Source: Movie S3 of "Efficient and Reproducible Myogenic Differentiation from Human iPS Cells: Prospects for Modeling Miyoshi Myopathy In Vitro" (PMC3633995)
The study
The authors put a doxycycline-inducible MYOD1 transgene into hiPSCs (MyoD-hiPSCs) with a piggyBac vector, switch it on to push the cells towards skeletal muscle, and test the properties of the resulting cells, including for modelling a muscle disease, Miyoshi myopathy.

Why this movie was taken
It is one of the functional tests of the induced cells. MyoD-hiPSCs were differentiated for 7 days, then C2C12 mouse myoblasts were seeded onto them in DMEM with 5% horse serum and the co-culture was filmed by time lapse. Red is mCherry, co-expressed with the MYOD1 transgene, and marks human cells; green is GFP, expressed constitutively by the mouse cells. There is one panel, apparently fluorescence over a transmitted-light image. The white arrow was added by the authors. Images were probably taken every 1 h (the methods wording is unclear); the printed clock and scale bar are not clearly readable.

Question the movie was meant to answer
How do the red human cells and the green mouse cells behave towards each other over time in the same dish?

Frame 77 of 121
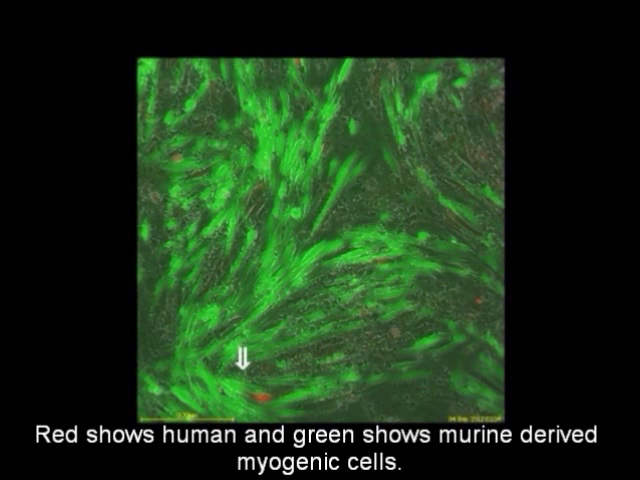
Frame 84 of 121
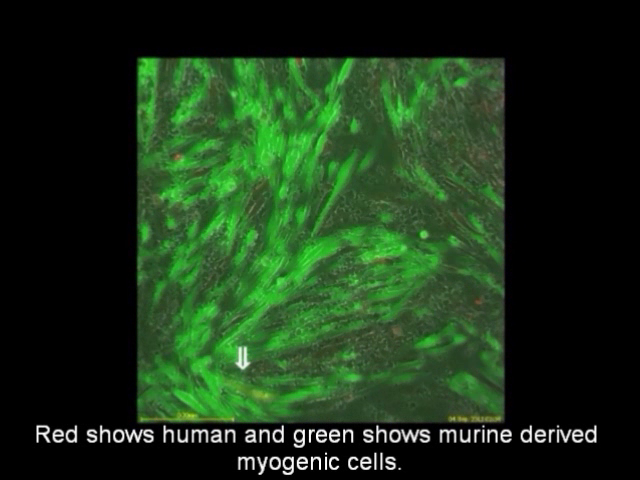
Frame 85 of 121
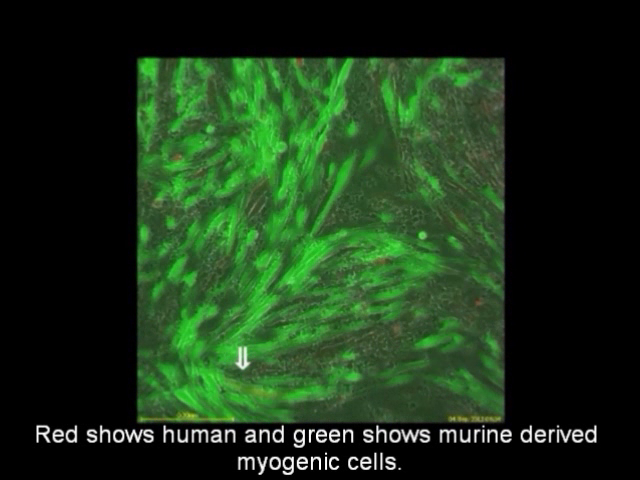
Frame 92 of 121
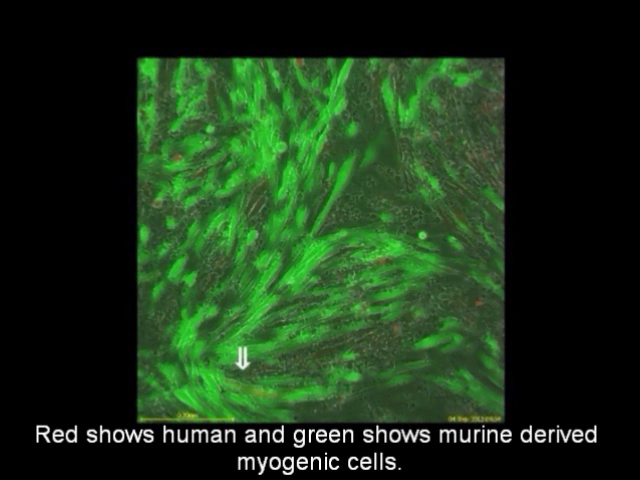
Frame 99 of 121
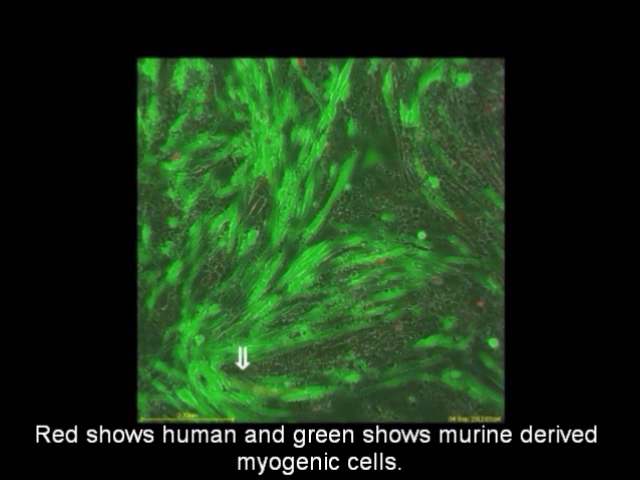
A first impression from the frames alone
Two reporters appear to exchange in both directions within one imaging step after about 11 hours of quiet contact. Seen: a compact mCherry-only body lies beside GFP spindles through frame 77. In the next image (frame 79) it is replaced by a longer body with both signals, which persists in every later time point. My earlier notes recorded mCherry appearing along the mouse spindle while GFP rose at the human site. Established: soluble reporters mix quickly once cytoplasms join. Inference: one cell-cell fusion, with a long quiet phase and a fast opening. The long delay suggests that acquiring fusion competence, rather than meeting a partner, is the slow step. Only one event is seen, and nuclei and membranes are not resolved.

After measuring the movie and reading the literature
One human and one mouse muscle cell fuse
One red human muscle cell lying against green mouse muscle cells stays purely red for 11 pictures and then, within one picture interval (probably an hour), begins to share colours with a mouse cell in both directions; the authors already show this fusion, and the film cannot say what set the delay.

The delay before this fusion cannot be explained from this film: there is one event, no membrane or competence marker, and no view of when the two cells first touched. The fusion itself is well supported, and the authors already present it.

The file's 121 frames hold 17 separate pictures. In the first 11 the arrowed human cell is a compact red body with a mouse spindle at its upper-left end. In picture 12, from frame 78, both places change together: green jumps at the human cell, red appears where the mouse spindle was, and green there falls. Equal boxes elsewhere and at other steps almost never change as much, and there is no shift or blur. In that first step 95% of the red is kept, while green summed over both sites hardly changes. That is redistribution between two cells. An overlying green cell would not move the red; elsewhere in the film a red object becomes yellow-green with its red unchanged, which is what overlap looks like. Membranes and nuclei are not resolved, so merger is inferred.

Several measurements limit the first reader's wording. The red peak keeps falling for two more pictures, so exchange begins, but is not shown to finish, within one step. Red later declines to 70-82% of its former total. Two other red objects dip slightly in picture 12, then recover. The 'about 11 hours' is a count of pictures: Methods suggest one per hour, the clock is unreadable, and a panel-wide brightness change between pictures 6 and 7 leaves a gap possible. Nor is the wait quiet: green builds up at the junction from picture 6, and the spindle's outline is lost in pictures 10-11. A late-arriving partner is possible.

That readiness to fuse is the slow step fits prior knowledge: the mouse cells went straight into low-serum medium, fusion assays use C2C12 after two to three days of differentiation, and Myomaker is thought to define competence. One unmarked pair adds little to that.

The paper reports the event in its text, in Fig. 5c and in this movie, and Fig. 5d supports fusion with human nuclei inside a green fibre. Fig. S8 gives in vivo support only. No delay is given; the legend's time interval is an unfilled placeholder. Faster films elsewhere show the same abrupt cytoplasmic transfer. The other films are not described as co-cultures, so a repeat cannot be sought. What remains new is one uncalibrated waiting interval, with an ordinary explanation.

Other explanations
1. A green cell sliding over the red one: about 4%. For: widefield, crowded green layer. Against: overlap should leave red where it was; here the red peak nearly halves and spreads. An in-film contrast: the object at (381,261) becomes yellow-green in images 15-17 while its red signal stays 42-45, as overlap predicts.
2. Death of the human cell and uptake of its material: about 3%. For: mCherry falls 20-30% after image 12. Against: smooth spindle signal for six images, no rounding or puncta, 95% of red kept in the first step.
3. Display, focus or splice artefact: under 1%. For: small transient red dip of two other objects in image 12. Against: they recover, no shift or blur, opposite changes at two sites.
4. Delay explained by late arrival of the true partner: about 30%. For: green builds up at the junction and the old spindle outline is lost in images 10-11.
5. Delay from slow pore opening after hemifusion, cells already competent: about 20%; invisible to soluble reporters.

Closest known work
Nearest: PMC3633995 (source, passages and figures opened): the same event reported as fusion; left over is only an 11-image pre-mixing interval and a two-way colour measurement for one pair.
PMC8693863 (passages opened): primary mouse myoblasts, 2-5 min imaging; cytoplasmic DsRed enters the myoblast as membrane label disappears at a fusogenic synapse. Same abrupt mixing, better resolved; not human-mouse.
PMC11634477 (passages opened): C2C12, protrusion at 30-60 min and label spread at 90 min; no long contact phase measured.
PMC7820291 (passages opened): a reversible hemifusion block separates C2C12 fusion from pre-fusion differentiation; cells used after 2-3 days in differentiation medium.
PMC5793351 (review, passages opened): Myomaker defines competence, Myomerger pore formation.
PMC5813369 (passages opened): C2C12 myoblast-myotube fusion in 48 h co-culture time lapse.

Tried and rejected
Clock reading by magnification and glyph correlation: no unambiguous hours. Second events: a red-to-yellow spot near (362,310), images 3-8, is small and irregular, fades without a two-colour spindle, not counted. (381,261) turns yellow-green in images 15-17 with red unchanged: overlap likely, undecided. (297,61) is cut by the panel edge and weakens to 40 in images 16-17: undecided. (177,157) is a round object present only in images 11-15: not counted. (253,190) is bright only in images 7-9 and fluctuates, so I withdraw it as a control for contact without mixing. My first conservation figure (75-90%) used clipped noise; the fibre-mask figure, 95% then 70-82%, replaces it. Slow diffusion from the lasting red hump: unproven, a thick nuclear region looks the same. The searches, which cover titles and abstracts only, gave no human-mouse contact-to-mixing delay: weak negative evidence.

